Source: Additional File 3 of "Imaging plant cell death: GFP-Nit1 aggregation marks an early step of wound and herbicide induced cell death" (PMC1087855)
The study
The authors injure living Arabidopsis seedlings mechanically, or treat them with herbicides, and use confocal time-lapse imaging of GFP-tagged markers to follow what happens inside the cells, both right at a wound and at a distance from it.

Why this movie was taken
It follows cells away from a wound over a longer period. A live seedling expressing GFP fused to the enzyme nitrilase 1 (GFP-Nit1, driven by the 35S promoter) was mounted in agarose and wounded above the root meristem. The wound is above the field of view. The single greyscale panel shows the root; brightness should report where GFP-Nit1 is, as no other channel is described. Each frame is a brightest-point projection of a confocal Z-series, taken every 2 min after wounding. The total is given as 90 min in the movie caption but 60 min in a related figure legend, and the file has 60 frames, so the exact duration is unsure. No clock or scale bar is visible in the first and last frames.

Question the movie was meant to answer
How does the distribution of GFP-Nit1 in root cells away from a wound behave over time, and what do the cells' contents do?

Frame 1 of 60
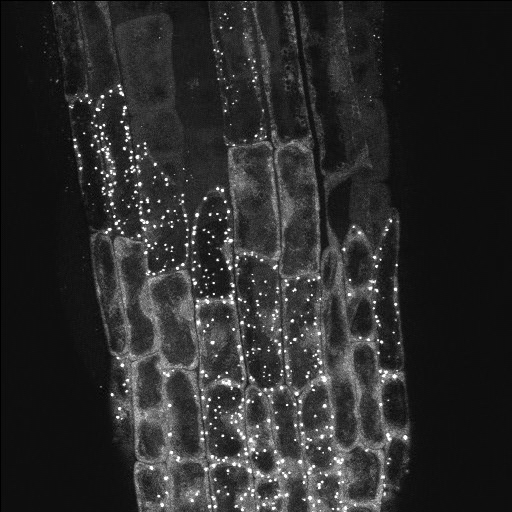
This is the surface of a living Arabidopsis root near the meristem, where files of short cells lengthen as their vacuoles expand and press the cytoplasm into a thin layer against the wall. Nitrilase 1 hydrolyses nitriles, including the auxin precursor indole-3-acetonitrile. In unstressed cells, GFP-Nit1 is mainly a soluble cytosolic protein, so diffuse signal outlines the cytoplasm and leaves the vacuole dark. The experiment asks whether injury farther up the root changes this distribution in cells that were not themselves cut, and whether their contents stay organised.

The response is already under way, and it differs from cell to cell. Some cells keep smooth GFP-Nit1 in cytoplasm around a dark vacuole, while direct neighbours carry dozens of bright puncta, mostly in the peripheral cytoplasm. The most punctate cells have little diffuse signal left, which suggests that soluble enzyme has gathered into aggregates, though one frame cannot show that conversion or exclude binding to an organelle. Toward the wound, several cells hold only a faint haze without sharp cytoplasmic margins; they may be a deeper or weakly expressing layer, or damaged cells. Beside the central files, one dark cell shows cytoplasm only as a thin layer along its wall and a faint strand at its end wall, from either shrinkage or a large vacuole with little enzyme. With no pre-wound frame, I cannot say that all these differences came from the wound.

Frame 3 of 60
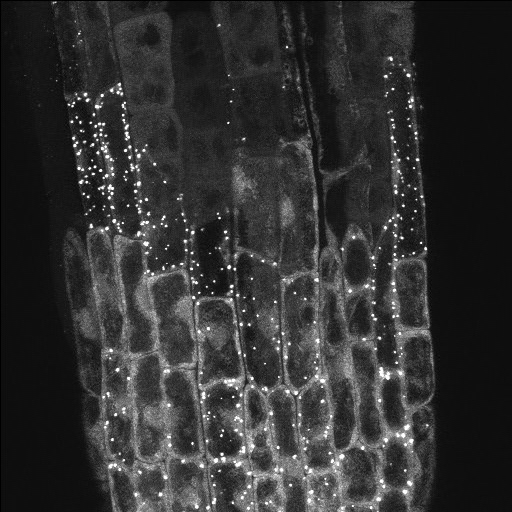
The short cells nearest the meristem are already losing GFP-Nit1 puncta: their number falls by about 40% from frame 1 to frame 3, while the diffuse cytosolic signal in the same region rises slightly. This is what release of the enzyme back into the cytosol would look like. The strongly punctate cells next to the dim zone show no such loss and stay punctate beside neighbours whose enzyme is smooth.

The central cells also appear to lose many puncta, but the optical stack has probably moved deeper, since flanking cells come into view and a different end wall replaces the punctate cell nearer the wound. Some of the decline may therefore be puncta left above the stack. Puncta that remain along these cells' side walls, around a dark vacuole, suggest that most lie in the thin peripheral cytoplasm.

At the root flank, a newly visible elongated cell full of puncta sits directly above one with smooth cytoplasm, so adjoining cells in a file can differ sharply. Some dim cells toward the wound contain rounded dark areas, perhaps nuclei or vacuoles that exclude the enzyme, which suggests that their compartments are still separate.

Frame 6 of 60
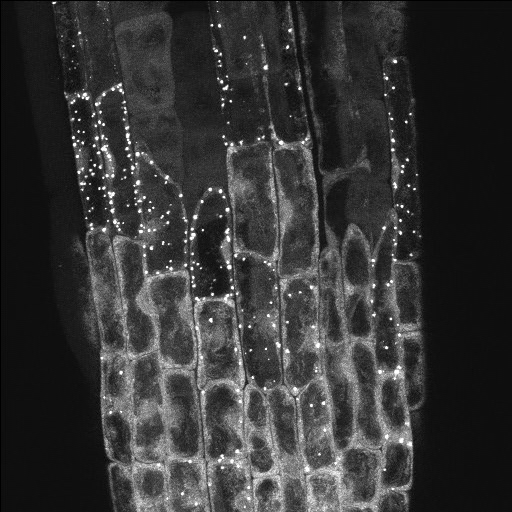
Puncta continue to thin out in the short cells farther from the wound, while cytosolic GFP-Nit1 persists and slightly strengthens around their vacuoles. Their walls stay recognisable, yet one cell near the midline falls from a dense scatter of puncta to a few near its edges. This may be reversible aggregates dissolving into the cytosol, but the imaged depth changed too, so some puncta may simply have left the stack. Strongly aggregated cells beside the dim zone keep their puncta, arguing against a root-wide release.

The stack now probably lies nearer the surface: outer flank cells drop out and the imaged root narrows. Two hazy central cells gain sharp cytoplasmic margins around dark vacuoles, and punctate cells appear above them. Tapering cells overlying a dimmer layer would fit lateral root cap over epidermis, so the dim cells are probably a deeper, weakly expressing layer.

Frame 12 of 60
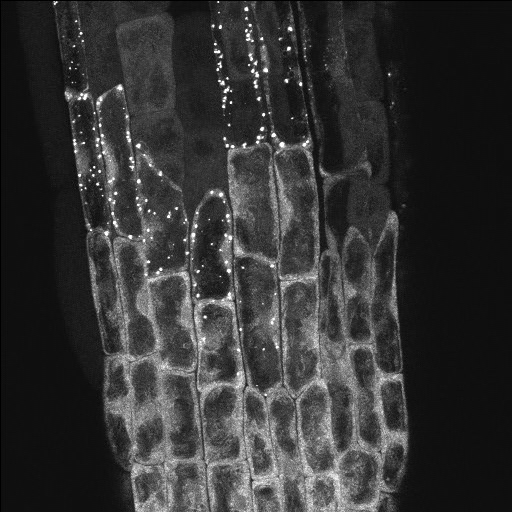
The cells nearer the meristem are clearing their GFP-Nit1 puncta while keeping enzyme in the cytosol, which makes reversible aggregation the best reading. The loss is gradual and staggered. The shortest cells, farthest from the wound, clear first, then a longer central cell and the tapering flank cell become almost smooth, while the central cell's neighbour still holds a few puncta. Many of these cells keep the same outlines and dark vacuoles throughout, so a shift in imaged depth cannot explain most of the loss. The elongated outer cell on that flank does come and go with depth, so its disappearance is not recovery.

Nearest the wound, the trend runs the other way. In one partner of the long central pair, single puncta roughly double in signal from frame 6 to frame 12, as if aggregates were still growing or fusing, although deeper focus earlier makes the size of the gain uncertain. The outermost flank cell at the wound side also gains bright puncta. Other cells near the wound remain punctate, though the inner flank cell has thinned and shows more cytosolic signal. Recovery therefore seems to advance toward the wound, perhaps because stress there was stronger or lasted longer. Puncta probably disassemble into soluble enzyme, but degradation could also remove them.

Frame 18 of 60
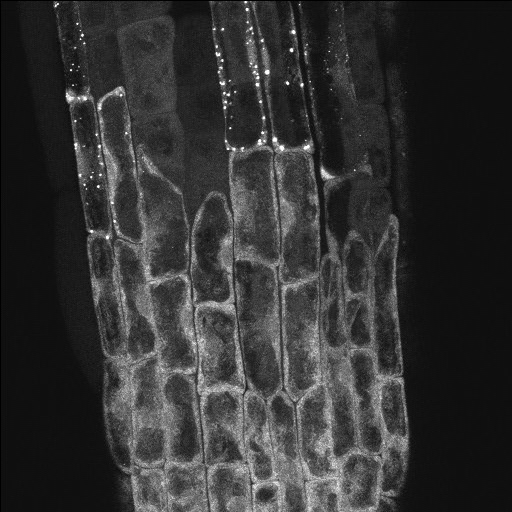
The wave of GFP-Nit1 recovery has moved toward the wound, and the enzyme now looks more released than destroyed. The dome-ended central cell was the clearest test. It was packed with puncta and low in diffuse signal, then lost most of its puncta within about four frames while smooth cytosolic enzyme filled its margins and a bulge on its side wall, probably cytoplasm around the nucleus. Degradation, which I left open, would not readily restore that signal, although new synthesis could add some. The angled neighbour cleared slightly later, its last puncta lingering at the end wall. On the flank, the inner cell has nearly cleared while the outer one keeps many puncta, so timing is set cell by cell.

The dark cell beside the long central pair does the opposite and starts aggregating late. A corner of its end-wall strand brightens more than one and a half times from frame 12 to frame 18, while the rest of the strand does not, and fine puncta newly line its thin cytoplasm. The long pair still holds large aggregates, although these have stopped growing and faint cytosolic signal lines the edges.

Cytoplasm and vacuoles keep shifting shape in the cleared cells, which suggests that they are alive and their tonoplasts intact.

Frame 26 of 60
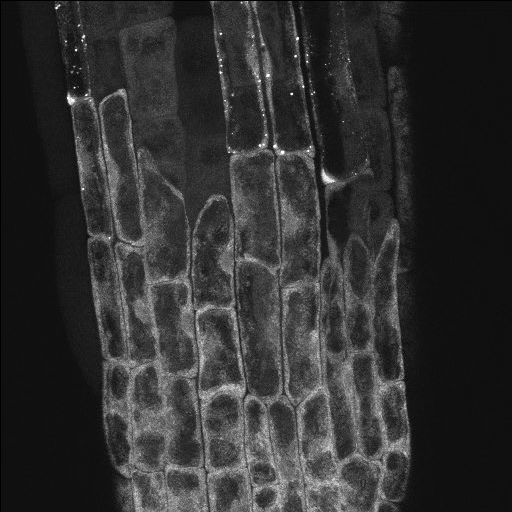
GFP-Nit1 recovery now reaches the long cells nearest the wound, still one cell at a time. The outer flank cell, the laggard last time, loses its scattered puncta step by step over about eight frames, keeping only one or two, while smooth cytosolic enzyme spreads along its margins. Its outline barely changes, so this is not a depth shift. The cell directly above it in the same file remains punctate with almost no cytosolic signal, so the boundary between recovered and unrecovered states lies at their shared end wall. Each cell probably clears by its own machinery, even if a graded stress sets the timing. On the opposite flank, the elongated outer cell, punctate when last in clear view, now shows smooth signal without puncta, which fits recovery.

The long central pair is midway: puncta are fewer and mostly smaller, and diffuse enzyme strengthens along the edges and in a spindle of cytoplasm, probably around a nucleus. The dark cell beside them shows no such return. Its end-wall clump brightens a little more and then levels off, and its fine puncta remain, so it may be damaged.

Nearer the meristem, cells stay free of puncta while vacuole lobes and cytoplasmic bridges keep rearranging.

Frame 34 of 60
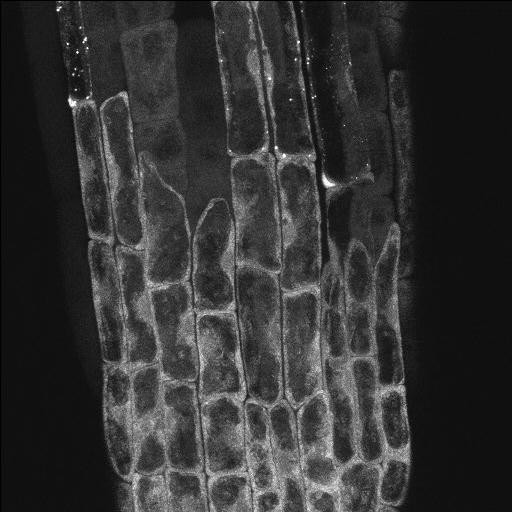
The long central pair nearest the wound is now close to full recovery, but more slowly than its neighbours. The dome-ended cell cleared in a few frames, whereas these two cells lose GFP-Nit1 puncta gradually over this whole interval and still hold some along their side walls and at the shared end-wall level. Smooth cytosolic signal meanwhile lines their margins and fills the bulges of cytoplasm, probably around nuclei, on either side of their common wall. That pairing again fits release of the enzyme from aggregates. Slower clearance nearer the wound could mean a larger aggregate load or weaker disassembly capacity.

The outer flank cell loses its last punctum, yet the cell above it remains densely punctate with little cytosolic signal. The dark cell's end-wall clump also persists.

Toward the meristem, no puncta return. Vacuole lobes join and separate as cytoplasmic bridges shift, while perinuclear bulges stay in place, so cell organisation holds despite active internal movement.

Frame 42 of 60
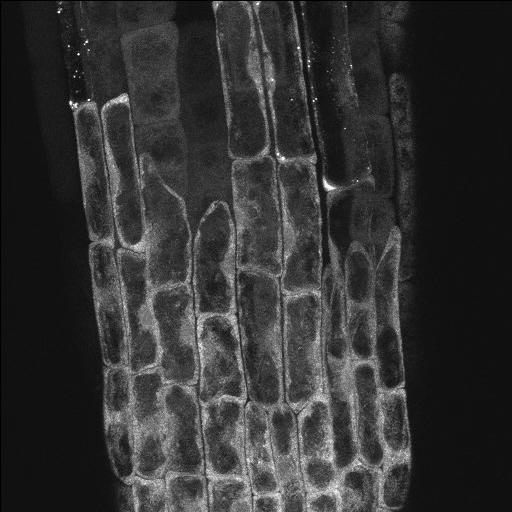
The long central pair nearest the wound finishes most of its recovery, again cell by cell. One partner now has essentially no GFP-Nit1 puncta and smooth cytosolic enzyme along its margins, while the other keeps a few along its far side wall and at one corner of its end wall. The remaining aggregates are probably the largest or most stable.

The cells that never began clearing still show no return of cytosolic signal. In the punctate flank cell, many puncta lie almost where they were eight frames ago, as does the dark cell's end-wall clump. Stalled streaming in damaged or dead cells would explain this, although a punctum in the recovering pair also barely moved, so immobility alone is not proof.

Nearer the meristem no puncta return. One midline cell repeatedly remodels its vacuole, ending with dark lobes curving around a broad cytoplasmic patch, while its neighbours' probable perinuclear bulges stay put. Recovered cells thus remain internally dynamic without aggregating the enzyme again.

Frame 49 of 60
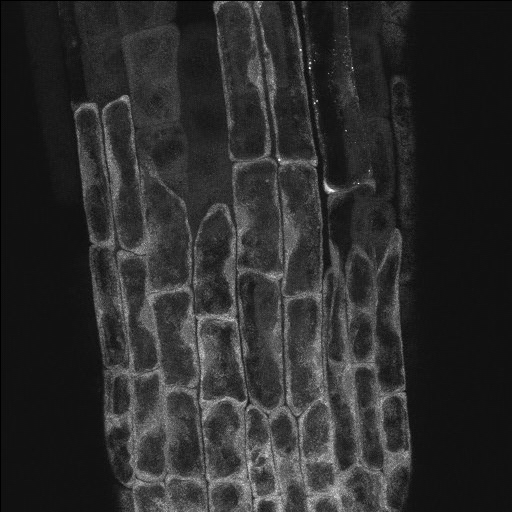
The long central pair nearest the wound has essentially finished recovering. The bright aggregate at one partner's end-wall corner shrinks to a speck, leaving only one or two faint puncta on its side wall, while cytosolic GFP-Nit1 still lines both cells.

The punctate flank cell fails instead. Within about five frames its puncta, its wall-lining signal and its weak diffuse signal all disappear, and no cytosolic enzyme replaces them. The recovered cell just below it in the same file keeps its outline and most of its brightness, and the deeper cells beside it stay much as they were, so a shift in imaged depth explains this poorly. As the puncta go, a single round body appears inside the cell and then slowly fades; it could be the nucleus or condensed contents. The whole sequence would fit rupture of the cell and leakage of its protein, though no membrane-integrity marker reports that here. The dark cell beside the central pair keeps its end-wall clump and side-wall puncta, still without cytosolic return.

Nearer the meristem, the remodelling midline cell briefly gathers bright cytoplasm along one side wall, then spreads it again around a broader vacuole. This looks like streaming, not renewed aggregation. In one short cell, curved strands loop around small dark compartments and keep changing shape, probably folds of cytoplasm between vacuole lobes.

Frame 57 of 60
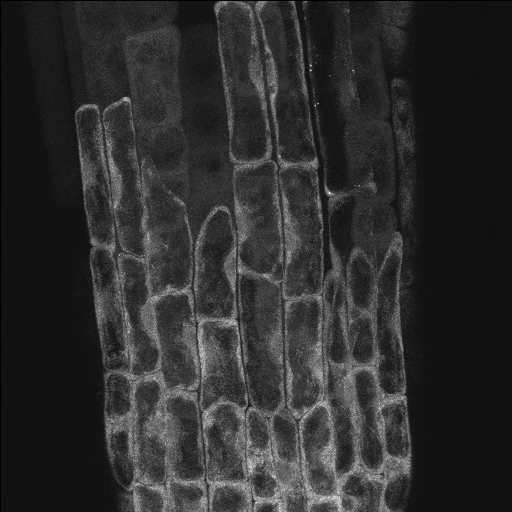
The recovered cells now hold a steady state: GFP-Nit1 stays cytosolic and no new round of aggregation appears. The long central pair keeps smooth enzyme along its margins and in the probable perinuclear bulges on either side of the common wall, and the last end-wall speck has almost gone.

The dark cell beside the pair is losing its aggregates without recovering. Its end-wall clump fades steadily by about 40%, well beyond the slight dimming of the whole field, and fewer side-wall puncta remain, but again no cytosolic signal replaces them. The strand that holds the clump and the walls of the neighbouring cells stay in view, so a depth shift is unlikely to be the main cause. Dispersal, degradation and leakage all remain possible. In the flank cell that lost its puncta, the round body also fades from view, and no enzyme returns.

Nearer the meristem, cytoplasm keeps moving within stable cell outlines. The midline cell redistributes its mottled cytoplasm from frame to frame, and the small looped compartments in one short cell give way at the end to a larger dark vacuole lobe beside dense cytoplasm, perhaps through lobes merging. Such mobility fits living cells whose response to distant injury was transient.

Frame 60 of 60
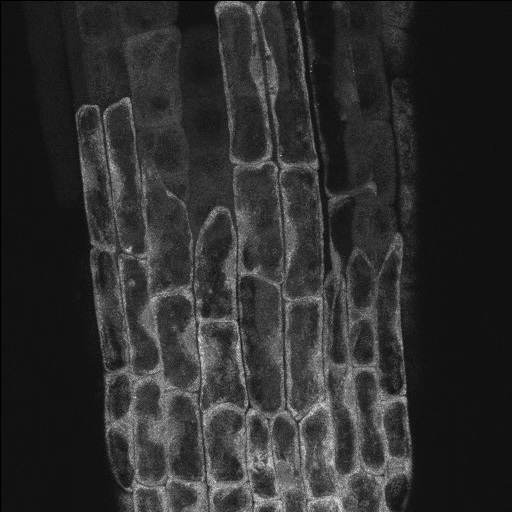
The recovered cells end the movie with GFP-Nit1 still cytosolic. The long central pair keeps its lined margins and the probable perinuclear bulges either side of the common wall. One bright spot does appear in the last frame, at an end wall of the inner flank cell that had cleared earlier, and a few fainter dots lie over nearby vacuoles. They could be cytoplasmic strands seen end-on or small new aggregates; with no later frame I cannot tell, but no cell fills with puncta again.

The dark cell's end-wall clump falls to little more than the brightness of the strand that carried it, which is still in place, and its side-wall puncta fade without any cytosolic return. Its fate stays unresolved.

Vacuoles keep remodelling: dark lobes re-form at one end of the midline cell, and the short cell below it gains a rounder vacuole under an arch of cytoplasm.

Overall, aggregation was reversible in most cells, clearing last toward the wound, while one flank cell lost its enzyme altogether. That fits a wound response from which most distant cells recover, though an unwounded control would be needed to establish the cause.

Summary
Nitrilase 1 is mainly a soluble cytosolic enzyme, but in these wounded-root cells much of it sits in puncta, which most cells later release. At frame 1, punctate cells with little diffuse GFP-Nit1 lie directly beside smooth ones. The short cells nearer the meristem are already clearing: their bright puncta fall from about 180 at frame 1 to about 50 at frame 6 and 10 at frame 10. The dome-ended cell clears around frames 13–16 and the outer flank cell by about frame 26. The long central pair nearest the wound finishes around frames 38–49, after one partner's puncta first grow until about frame 12. As puncta vanish, smooth cytosolic signal returns, so disassembly explains the change better than degradation alone, although new synthesis could contribute. Vacuoles and cytoplasm keep moving in recovered cells, so these are probably alive. Two cells differ. A flank cell loses all its puncta and signal within about frames 42–47 and is probably dead. A dark cell gains an end-wall clump and fine puncta from about frames 10–22, then loses them after frame 48 without cytosolic return. At the stated 2 min per frame, frames 10, 16, 26 and 49 fall near 18, 30, 50 and 96 min after the first frame. The reported totals (60 or 90 min) conflict with that interval, so frame order is safer than minutes.

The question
The movie answers the question partly. It clearly shows that GFP-Nit1 aggregation away from the wound is reversible in most affected cells: frames 1, 12, 26 and 49 show puncta giving way to cytosolic enzyme, generally later toward the wound. The contents of recovered cells stay organised yet mobile, with vacuole lobes reshaping through frame 60 and probable nuclei staying in place. No general second round occurs, although one bright spot appears at an end wall in frame 60. The movie starts too late to show most aggregates forming. A companion movie (Additional File 1) does show it: in another wounded root, mostly diffuse GFP-Nit1 becomes visibly granular within about two minutes of imaging. This movie has no pre-wound frame or unwounded control, so wounding is a likely cause, not a demonstrated one. Depth shifts, mainly in the first few frames, leave a few cells uncertain.

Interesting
1. The distance gradient has exceptions. The two cells just below the long central pair are smooth at frame 1, while cells farther from the wound are full of puncta. They may never have responded, may have recovered early, or may differ in identity. The difference is clear; the cause is not. Imaging from before wounding with cell-type markers would test this.

2. In one partner of the long central pair, the median signal of single puncta rises about 3.5-fold from frame 1 to frame 12 and then falls, while other cells clear. Aggregates may grow or fuse before dissolving, which could delay recovery. Plant nitrilases form helical filaments in vitro (PMC6637149), so reversible self-assembly is a possible basis, but that is a guess. Early depth changes limit confidence in the size of the rise; fixed-depth tracking of single puncta, with photobleaching to measure exchange, would test it.

3. Neighbours in one file end oppositely. The outer flank cell recovers by about frame 26, while the cell above it stays punctate until about frame 42, then goes dark as a round body appears inside it at frame 45. The recovered cell below keeps its outline, so a depth shift is unlikely. Long-lasting aggregates may mark cells that will die, whereas quick release marks survivors. One cell is weak evidence; propidium iodide and a nuclear marker, followed in many cells, would test it.

